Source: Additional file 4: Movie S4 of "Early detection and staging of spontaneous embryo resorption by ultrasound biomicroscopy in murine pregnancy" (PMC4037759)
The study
The authors follow pregnancies of wild-type C57BL/6 mice with ultra-high-frequency ultrasound, usually once a day, and compare conceptuses undergoing spontaneous resorption with normal littermates. The mothers are under isoflurane anaesthesia; no gene is altered and no drug is given to cause resorption.

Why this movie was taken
It follows two numbered conceptuses, R16 and R17, which the authors first flagged for resorption on day 9, and a normal embryo for comparison. All are scanned on day 11 of pregnancy, in a first scan and again 3 h later. The images are live grey-scale ultrasound (standard setting 50 MHz), with no stain or fluorescent marker: strongly echoing material is bright and clear fluid is dark. The first scan opens with three panels, left to right: normal embryo, R16, R17. The second scan is titled "2nd scan, 3h later"; its last frame shows R17 alone, at right, with red arrows and printed labels. No scale bar is visible in the frames supplied, and playback speed is not stated.

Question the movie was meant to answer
How do R16 and R17 compare with the normal embryo in structure and heart activity on day 11, and does anything change within 3 h?

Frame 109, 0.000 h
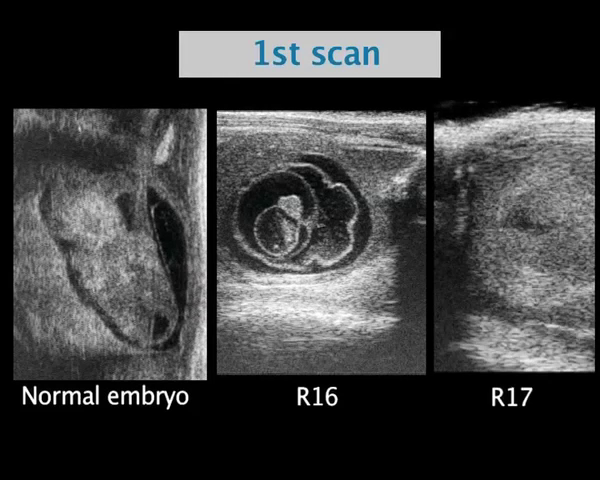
Each conceptus is an embryo within its amnion and yolk sac, embedded in maternal decidua and developing placenta. In normal mouse pregnancy, the heart is already beating by day 11, driving blood through embryo and yolk sac while the chorioallantoic placenta takes over more of the exchange. A failing circulation therefore threatens oxygen supply and growth, although in spontaneous resorption the heart may fail either as a cause or as a consequence. A day earlier the authors had still labelled R16's heartbeat as normal, and R17 as having a heart, a head and a fluid-filled pericardium. The scans ask whether both retain an embryo and a heartbeat, and how far they decline in 3 h.

The three conceptuses already differ. The normal embryo has built a solid, echo-rich body that nearly fills its sac, leaving only narrow fluid spaces. R16 still holds its chamber open, but fluid and thin membranes dominate: a folded inner layer, probably yolk sac, has drawn away from the wall, and beside it lies a thin-walled, fluid-filled vesicle with a small dense mass, possibly a stunted embryo with a distended cavity. R17's scan opens on a small rounded mass in a crescent of fluid, probably an embryo in a reduced chamber, and then slides off it into nearly uniform tissue around a faint dark remnant, so that solid appearance is the chamber's edge and not a collapse. One moment of scanning cannot establish whether any heart is beating.

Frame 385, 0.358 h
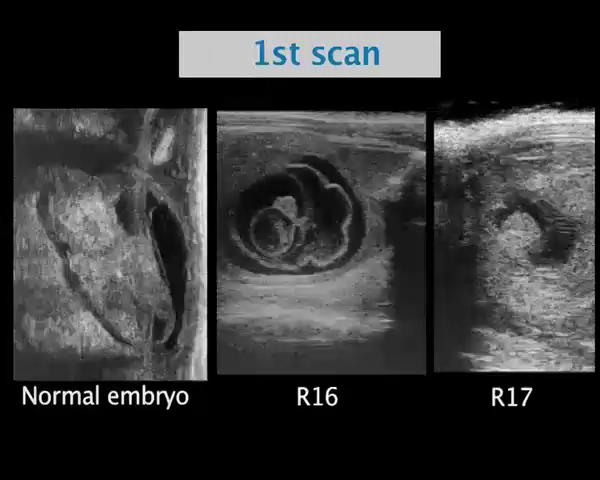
The normal embryo's heart is probably already seen beating: the margin of its bright, lobed mass moves in and out against a thin dark rim while the trunk, brain and membranes around it stay almost still. R16's possible heart shows nothing comparable in the same stretch, where its section is held steady; the echogenic strand in its vesicle varies no more than the dense tissue beside it. A slow or weak beat, or a heart outside this plane, could still be missed.

R17 holds a conceptus in an open chamber: a rounded, echo-rich mass projects into a crescent of fluid, and other sections show a compact, lobed body there, probably a small embryo, that changes mainly where the section shifts. The same short clip of each conceptus is being replayed, so the recurring views are neither growth and breakdown nor repeated examinations.

R16 keeps the same architecture through its sections: a small dense mass joined to a thin-walled vesicle, inside a folded inner membrane. The strand could be a heart in a fluid-swollen pericardium, since pericardial effusion commonly accompanies failing circulation in mouse embryos, but a ballooned amnion or other embryonic cavity would look similar. The normal embryo remains bulky and solid, consistent with sustained growth.

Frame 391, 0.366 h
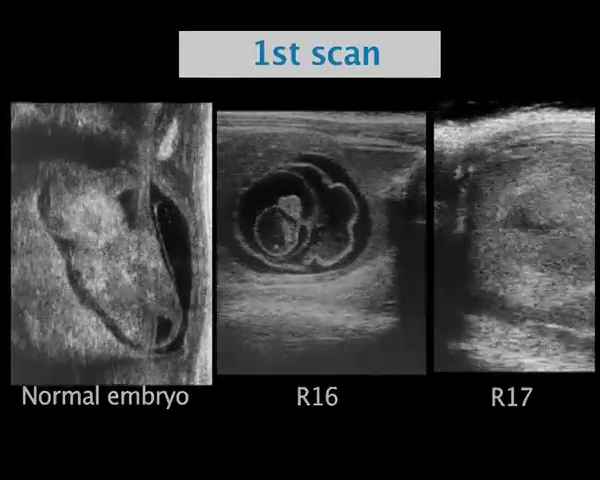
The conceptuses have not visibly changed; the scan has moved to neighbouring sections, and the normal embryo's panel is also being enlarged, so its larger outline is not growth.

R17's implantation site now shows mostly solid, fairly uniform tissue, probably decidua with some placenta, and only a faint dark trace of the chamber. The section has passed the chamber's edge, so this view says little about chamber size. It does show that the site keeps much of its maternal bulk, which fits an embryo failing ahead of its decidua, though it cannot show whether that tissue is healthy.

R16's inner membrane is thrown into scallops. If it is yolk sac, the slack folds could reflect lost fluid pressure or poor vessel filling, or stunted contents no longer holding it taut; an oblique cut could exaggerate them. The smooth, fine membrane beside the normal embryo lies close to its body and may be amnion, so it is not a fair comparison. These few sections add nothing on R16's or R17's heart activity.

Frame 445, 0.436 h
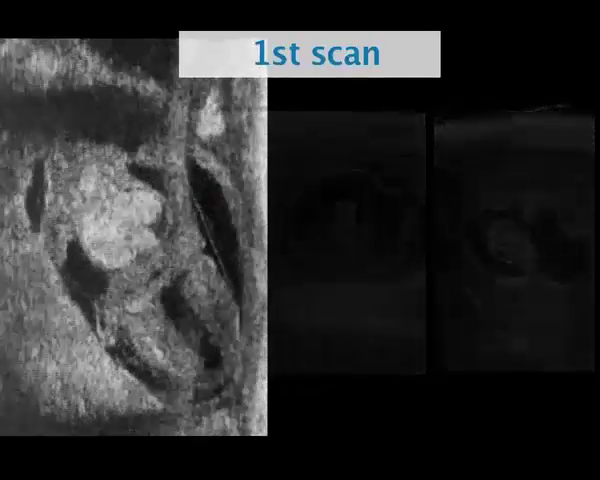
The normal embryo has internal organisation that neither R16 nor R17 shows. Deeper sections open a fluid-filled cavity within its thick tissue, and two dark spaces that look separate in one plane join in the next, as expected of brain ventricles linked around the bends of the neural tube. If so, this end is the head. Beside it lies a lobed, strongly echoing mass, partly outlined by fluid. It is probably the heart, since nucleated embryonic red cells make blood echo strongly at this frequency and its margin is the part that moves most against still surroundings, but folded body or placental tissue may form part of the mass. The opening and joining of the cavities comes from the sweep, and the larger outline from enlargement, so no growth is shown.

R17's compact, lobed mass returns within a curved fluid space, supporting a small retained embryo in a chamber that takes up a substantial part of the site in these sections. R16 keeps its dense mass and folded membranes; the dimming of both panels is editing, not tissue loss.

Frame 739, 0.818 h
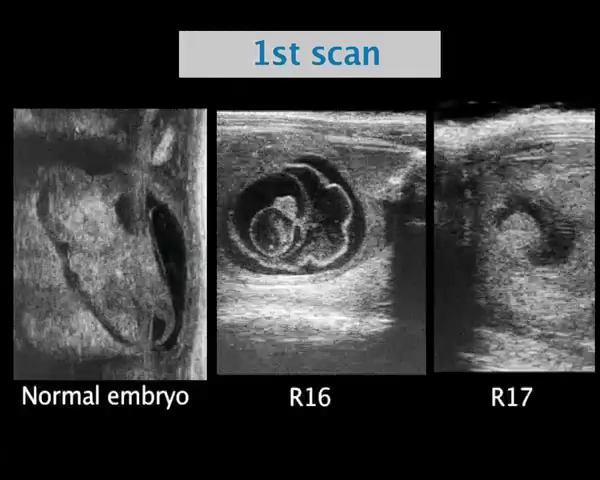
The normal embryo's heart is beating inside a close-fitting pericardium. The authors' "Pericard" label marks the thin boundary beside the lobed, echo-rich mass, identifying the mass as a blood-filled heart. Its rounded outer lobe draws in, leaving a dark fluid rim under the pericardium, and then swells back to meet it. The embryo drifts one way through each pass, but the lobe empties and refills more than once while the ventricle, trunk and amnion change far less, so a simple sweep does not explain it. The repeated clip and unstated playback speed do not allow a rate. A strong heart with little free pericardial fluid fits a body that nearly fills the amnion.

The "Amnion" label marks the smooth membrane close to the body, with fluid probably in the exocoelom beyond it.

R16's nested membranes now suggest a small embryo in an oversized amnion, with the folded yolk sac outside. If its vesicle is pericardium, it is greatly distended, consistent with effusion from circulatory failure. R17 retains its rounded mass in crescent-shaped fluid. Neither has visibly declined.

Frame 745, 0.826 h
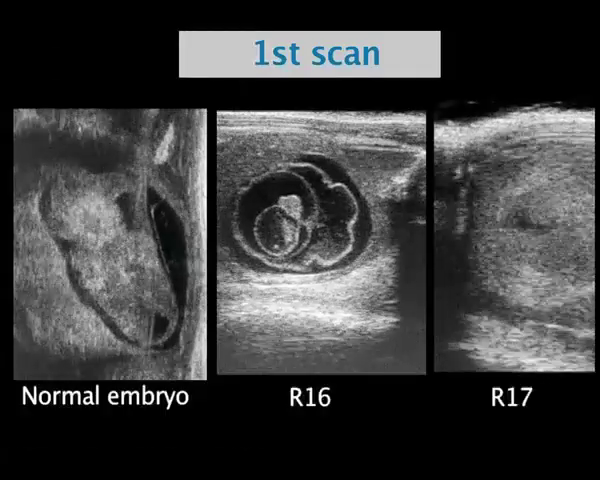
None of the three conceptuses visibly progressed; the scan has moved to neighbouring sections. R17's rounded mass and fluid crescent give way to nearly uniform tissue around a faint dark slit. That is too abrupt for resorption, and the following sections of this same replayed clip bring the chamber back, so the plane has passed the edge of the chamber into surrounding decidua.

R16's section separates its compartments more clearly. A nearly circular, smooth membrane encloses clear fluid and the small embryo, supporting its identification as amnion. The scalloped membrane, probably yolk sac, lies outside it across faintly speckled fluid, likely the exocoelom. The amnion is therefore still rounded while the yolk sac is slack, which suggests an embryo too small for its sac rather than general collapse. The strand in its vesicle changes outline slightly, but this could be sweep or beating. The normal embryo still fills its amnion.

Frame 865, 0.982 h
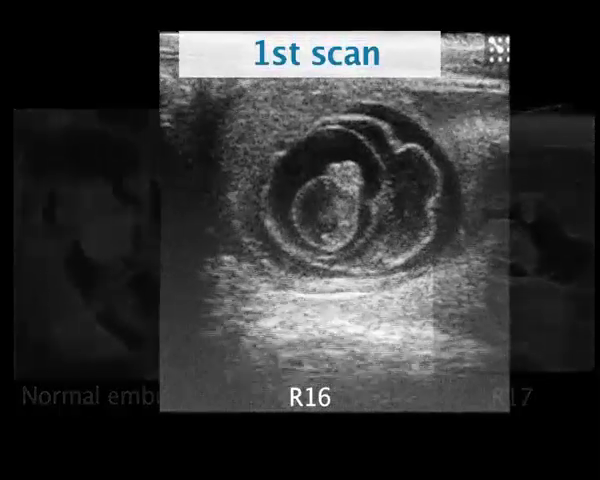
R16 still holds a small embryo inside intact nested membranes, and nothing suggests that it declined over this interval; its larger size is editorial enlargement. Its dense tissue now runs from a knob down one side of the thin-walled vesicle, so the vesicle looks like part of the embryo's body rather than a separate sac. That favours a distended pericardium, though another swollen body cavity remains possible. Fine echoes fill the vesicle and exocoelom, while the amniotic fluid in the same section stays dark. The vesicle fluid may therefore carry cells or protein, or the section may be grazing its wall.

R17 also keeps an embryo and membrane despite being flagged on day 9: passing sections show a compact body with a small dark space inside, a separate rounded profile, perhaps another part of the same embryo, and a thin curved membrane, probably amnion or yolk sac, in clear fluid. Heart activity remains unresolved in both.

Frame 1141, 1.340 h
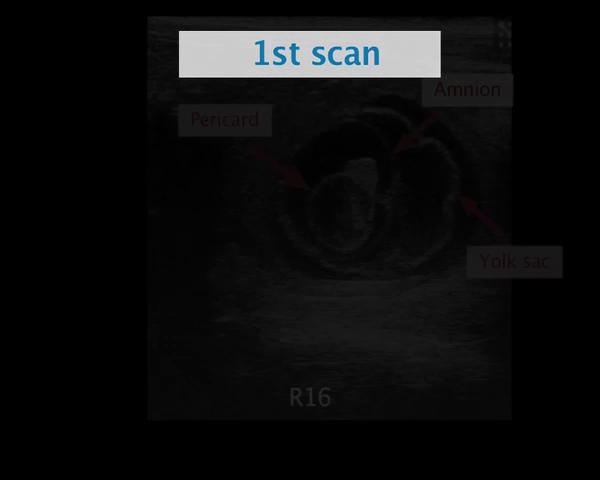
R16's embryo has a greatly swollen pericardium. The authors' "Pericard" label marks the wall of the thin-walled vesicle, which rivals the rest of the visible embryo in size, whereas the normal embryo's pericardium fits closely around its heart. The echogenic tissue along one side inside it is therefore probably heart, with the dense knob outside belonging to the body. Such effusion commonly accompanies poor cardiac output and raised venous pressure in mouse embryos, and the fluid could in turn hamper filling. It does not show whether the circulation failed first.

The "Amnion" and "Yolk sac" labels confirm the rounded inner membrane and scalloped outer one, with exocoelom between them. Both persist around the stunted embryo, so growth and circulation appear to have faltered before the membranes broke down. The pericardial fluid looks clearer away from the dense tissue, weakening my suggestion that it carries cells or protein. R16 shows no progression; the labelled view looks frozen and then fades, leaving its heartbeat unresolved.

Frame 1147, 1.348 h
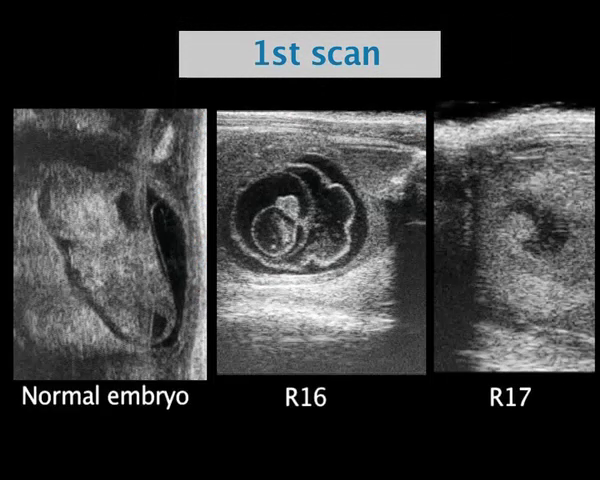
The conceptuses have not visibly declined: the movie returns from the enlarged, frozen R16 to side-by-side panels of the same first scan, so R16's smaller size is not shrinkage.

With its labelled membranes now seen in the whole site, R16 shows a mismatch between embryo and chamber. Its scalloped yolk sac stands away from the decidua across a dark fluid gap, probably the yolk cavity, while the amnion lies against one side of the yolk sac. The chamber therefore stays open even though a stunted embryo and slack yolk sac do not fill it. Speckled tissue in the exocoelom between the amnion and the infolded yolk sac may be allantois, the future umbilical connection, or obliquely cut yolk sac.

R17's rounded mass again borders a small, irregular fluid space within a thick maternal site, whereas the normal body nearly fills its sac. No heartbeat can be judged.

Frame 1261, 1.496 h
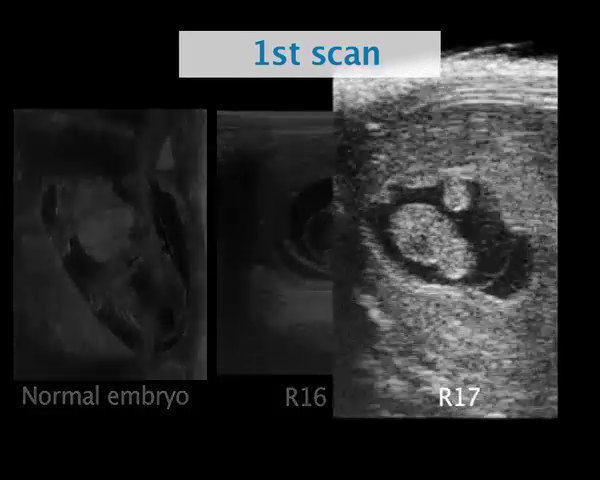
R17's embryo keeps a compact outline, but it is small and has little internal organisation, and nothing suggests it changed over this interval. Its oval, echo-rich body is almost uniform apart from a slightly darker centre, with none of the broad ventricle-like spaces of the normal embryo and no ballooned pericardium like R16's. In the authors' day-10 scan, however, R17 still had a labelled heart inside a large fluid-filled pericardium, and a head. It has therefore lost those cavities in about a day, probably through degeneration and fluid loss rather than an early arrest that left it without them. R16 today resembles R17 the day before, so the two may be at different points on one course of failure, although a different section of R17 could still reveal a small cavity.

A rounded knob meets the chamber lining beside the body. It may be allantois or the forming placental attachment, or another part of the embryo. A thin membrane, amnion or yolk sac, still curves through the fluid, so R17's chamber is larger than the small space I described last time. Its disappearance and return reflect the sweep, and the enlargement is editorial. Heartbeat remains unresolved.

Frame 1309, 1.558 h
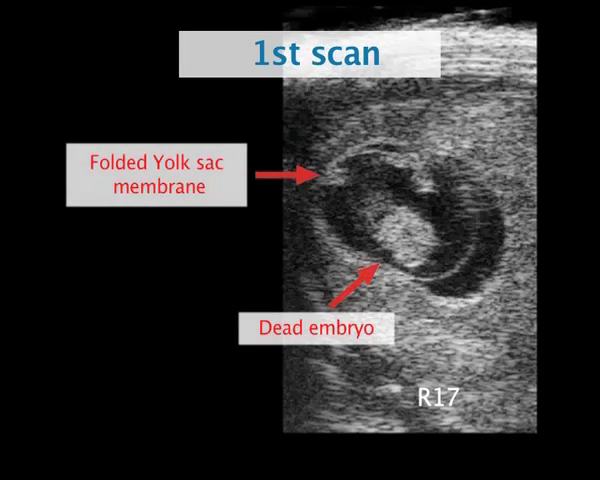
R17's embryo is already dead at this first scan, according to the authors' label, although its body still has an outline. The authors presumably judged death from an absent heartbeat in the live scan, which these frames cannot confirm. Death therefore came before its tissue dispersed: just before the labelled view, the body is still compact and split by a cleft into two lobes. The smaller mass now seen reflects another section, held still, and not shrinkage.

R17's yolk sac persists as a "folded" membrane. The thin curve at the opposite end of the chamber is probably its continuation, separated from the decidua by clear fluid. Without a beating heart, vitelline blood flow would stop, and a small, dead embryo would no longer hold the sac taut. Histology of spontaneous resorptions from this study series likewise finds apoptosis starting in the embryo itself and, in a day-12 case, a well-preserved yolk sac, taken as one of the last structures to degenerate (PMC6953269). Whether R17's membrane is itself alive is unknown. The lining knob I took for allantois or placenta could instead be folded yolk sac. No distinct amnion is evident here, unlike in R16.

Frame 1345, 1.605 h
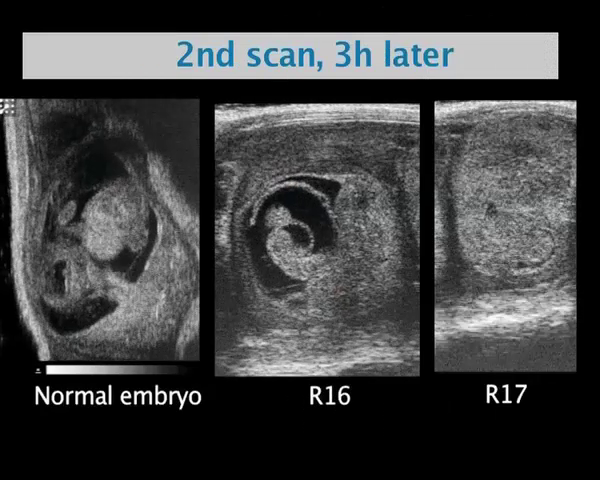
After 3 h, R16 still holds a recognisable embryo in an open chamber, so any decline has not yet dispersed its body. Dense tissue with a knob at one end curves around a thin-walled, dark-centred vesicle, much as in the first scan; this is probably the same pericardium. Its smaller share of the body here could mean less effusion, but an edge section would look the same. The outer membrane, probably yolk sac, now arches smoothly instead of in scallops, which may also reflect the plane.

R17's site is nearly solid tissue, with a small dark spot and a thin curved echo that may be residual membrane, chamber lining or the edge of the uterine lumen. Loss of the chamber around the dead embryo would fit, but off-centre sections in the first scan looked similar, so loss within 3 h is not established.

The normal embryo remains bulky; the small oval profile in the fluid beside it may be a limb bud or tail. No heartbeat can be judged in so short a stretch.

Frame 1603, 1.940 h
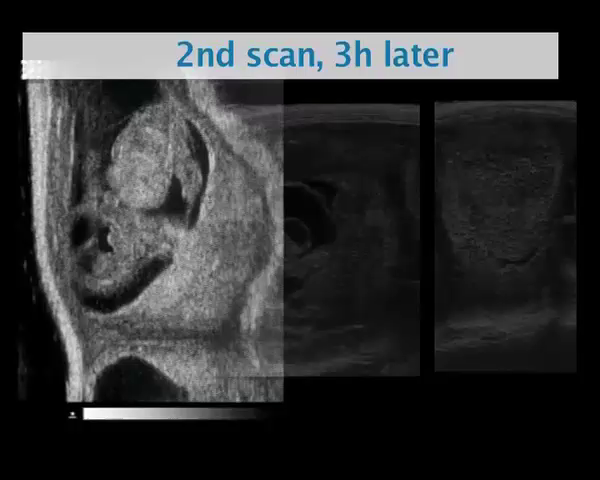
R17 has probably lost its fluid chamber during the 3 h. Across one pass through the site, replayed several times, no section reopens the fluid crescent, compact body and folded yolk sac that filled much of the first scan; only small dark clefts and a thin curved echo appear, and some of these may be uterine lumen rather than chamber. The several planes within the pass strengthen this over my last note, but the replays add nothing, and a sweep that missed the chamber is still possible. The chamber could have collapsed as fluid was absorbed and uterus and decidua pressed in, or it could have burst: in other resorptions of this study series the capsular decidua ruptured and the dead embryo passed into the uterine lumen (PMC6953269). A strongly echoing speck in a darker patch may be clot, debris or calcification.

R16 keeps its embryo in open fluid. Its thin-walled vesicle, probably the pericardium, sometimes appears as a complete ring, so the effusion has not resolved. The outer membrane stays smooth rather than scalloped, but I cannot see separate amnion and yolk sac clearly.

The normal embryo retains its bulky tissue and probable brain ventricle; its larger image is editorial. No heartbeat can be judged.

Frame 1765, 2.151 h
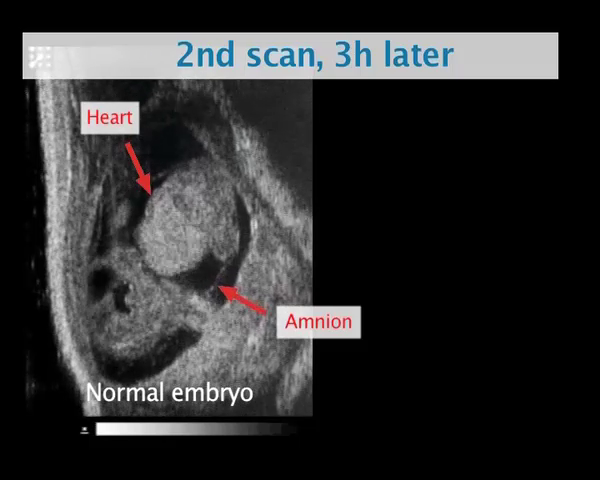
The normal embryo shows no sign of decline after 3 h: it keeps a compact heart and a close-fitting amnion. The authors' "Heart" label points to the margin of the lobed, echo-rich mass, supporting my reading that it includes the heart. Its brighter lobe is probably blood-filled chambers and the duller tissue beside it body wall or trunk, though the label does not mark where one ends. No broad fluid space surrounds the heart, unlike R16's swollen pericardium, so nothing suggests effusion.

The bright lobes change outline while the amnion and deeper cavity stay nearly in place. Filling and emptying chambers would do this, but a small oval profile nearby also comes and goes, so shifts in section contribute and I cannot confirm a beat.

The "Amnion" label marks a fine membrane separating a wedge of amniotic fluid beside the body from an outer fluid crescent, probably exocoelom. A growing embryo would leave only such narrow spaces.

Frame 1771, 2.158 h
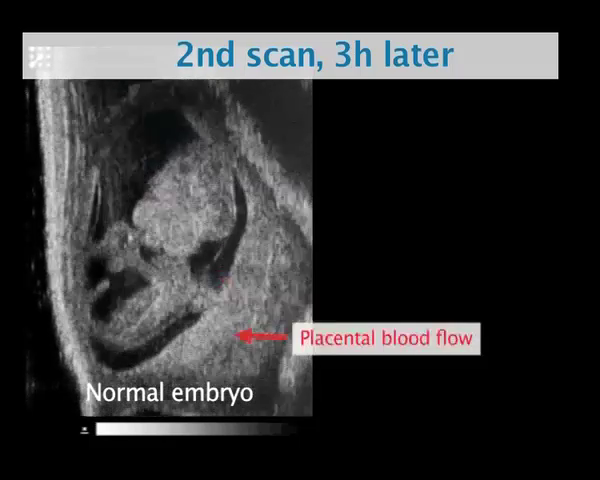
The normal embryo has a perfused placenta, according to the authors' "Placental blood flow" label, which marks the thick, echo-rich tissue just beyond the fluid crescents around the embryo. The authors presumably saw blood echoes streaming through it in the live scan; these stills cannot show that motion, or whether the blood was maternal, embryonic or both. In mice at this stage, maternal blood enters the forming labyrinth while the embryo's heart sends its own blood there through the umbilical vessels, so exchange depends on both circulations. The placenta's position supports the outer crescent as exocoelom, lying between amnion and chorionic side of the placenta.

The embryo itself shows no decline. Its bright lobed mass has a new outline, and the two dark spaces in the probable head now join into a wider cavity. Both changed together, so a shifted section explains this better than a heartbeat or ventricular swelling.

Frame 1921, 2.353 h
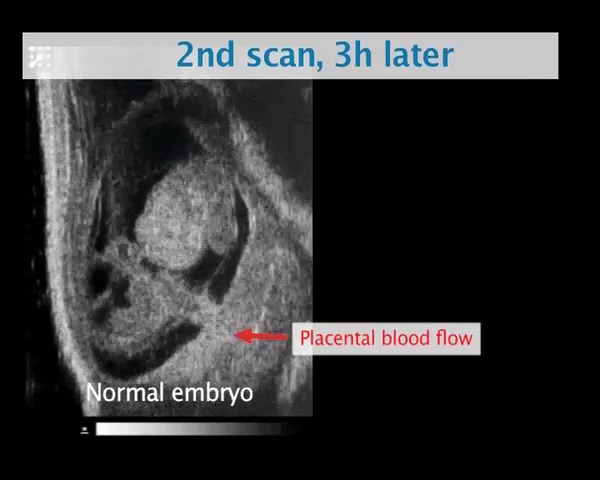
The normal embryo appears to be joined to its placenta by a short bridge of bright tissue, the likely site of the umbilical connection. The bridge crosses between the two fluid crescents and merges with the placenta near the "Placental blood flow" label. An umbilical cord here would carry blood from the embryo's heart to the labyrinth and back. However, a single plane cannot rule out body wall or a fold of membrane lying against the placenta, and the stills show no flow.

The embryo has not visibly changed beyond this. The cavity in the probable head narrows, splits and widens again, while the bright lobed mass shifts outline with it. A short stretch of the scan is being replayed, so the recurring views are neither ventricular swelling nor a heart cycle. The fine amnion remains in the fluid wedge and no broad fluid space opens around the probable heart, so the second scan still gives no sign of effusion like R16's.

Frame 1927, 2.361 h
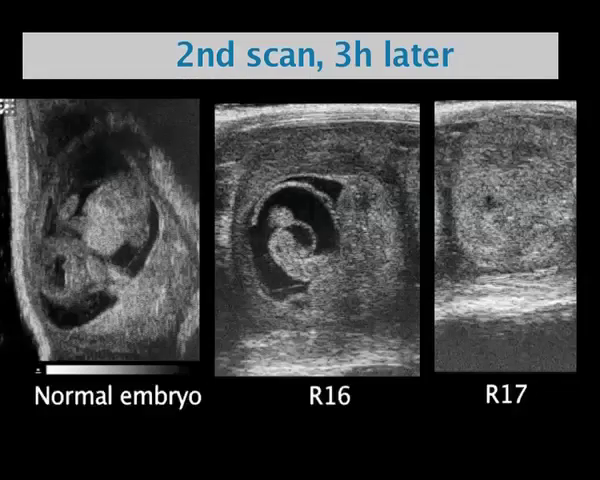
R16's embryo still has a cohesive body after 3 h, and in this section its lower end runs into a broad dome of solid tissue beside the chamber, probably placenta with decidua. This would be the expected site of an allantoic or umbilical connection, so R16 may have made its attachment and failed afterwards, but contact within one plane proves neither a cord nor blood flow. The thin-walled ring beside its body, probably pericardium, still holds clear fluid, so the effusion persists. A smooth, bright membrane, probably yolk sac, arches over the embryo with dark fluid on both sides; I cannot make out a separate amnion, which may be pressed against it, out of plane or lost.

R17's site again shows only a pinpoint dark gap in nearly uniform tissue, in keeping with chamber collapse but still open to a missed section. The return to three panels is editorial, so none of the conceptuses has visibly progressed, and no heartbeat can be judged.

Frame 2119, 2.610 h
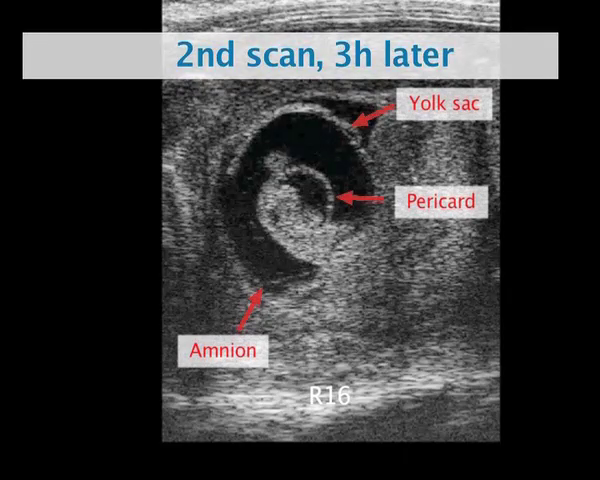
R16's embryo still carries its pericardial effusion after 3 h and keeps its surrounding membranes. The authors' "Pericard" label confirms the thin-walled ring as the pericardium, bulging from the body with a crescent of clear fluid beside dense tissue that is probably heart. Its outline opens and closes between sections, so a beat cannot be separated from the sweep, and the lack of a "dead" label does not prove that R16 is alive.

The "Yolk sac" label confirms the bright arch, now smoother than in the first scan. The "Amnion" label marks the faint lower edge of the fluid, arguing against the loss of the amnion I raised earlier. With no clear exocoelom between the two membranes, the amnion may lie against the yolk sac because fluid has redistributed, though a different plane could also hide the gap.

R17's site still shows only small clefts and an echogenic speck, consistent with chamber collapse. R16's growth in the picture is enlargement.

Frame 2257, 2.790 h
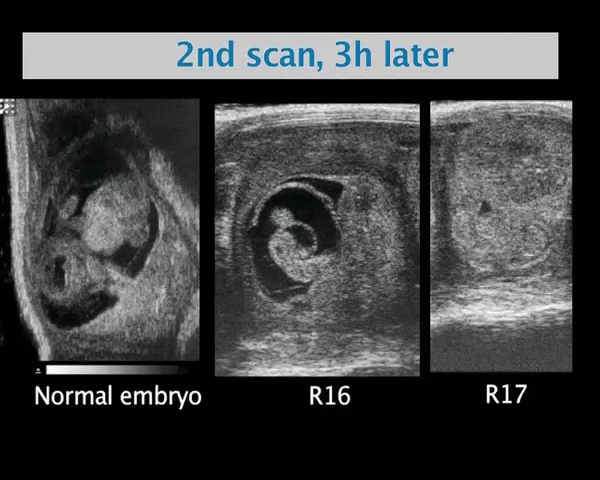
R16 and the normal embryo have not visibly changed. R16's labelled view was frozen, so its steady pericardium and probable heart say nothing about a beat, and its smaller size on return to the three panels is editorial.

With R16's whole site in view again, its yolk sac lies against the chamber wall over most of its arc, leaving only a small wedge of fluid beside the placental-decidual dome. In the first scan, the scalloped sac stood away from the decidua across a wider gap. Yolk-cavity fluid may have been absorbed or the chamber may have tightened around the sac, which would also fit its smoother outline, but a different plane could do the same.

R17's site holds a small dark cleft and fine curved echoes within nearly uniform tissue. The curved echoes near the site's margin may be remnants of yolk sac or chamber lining pressed into the decidua, or the uterine lumen running past the site. Either would fit a chamber that emptied after the embryo's death, although a section missing the chamber remains possible.

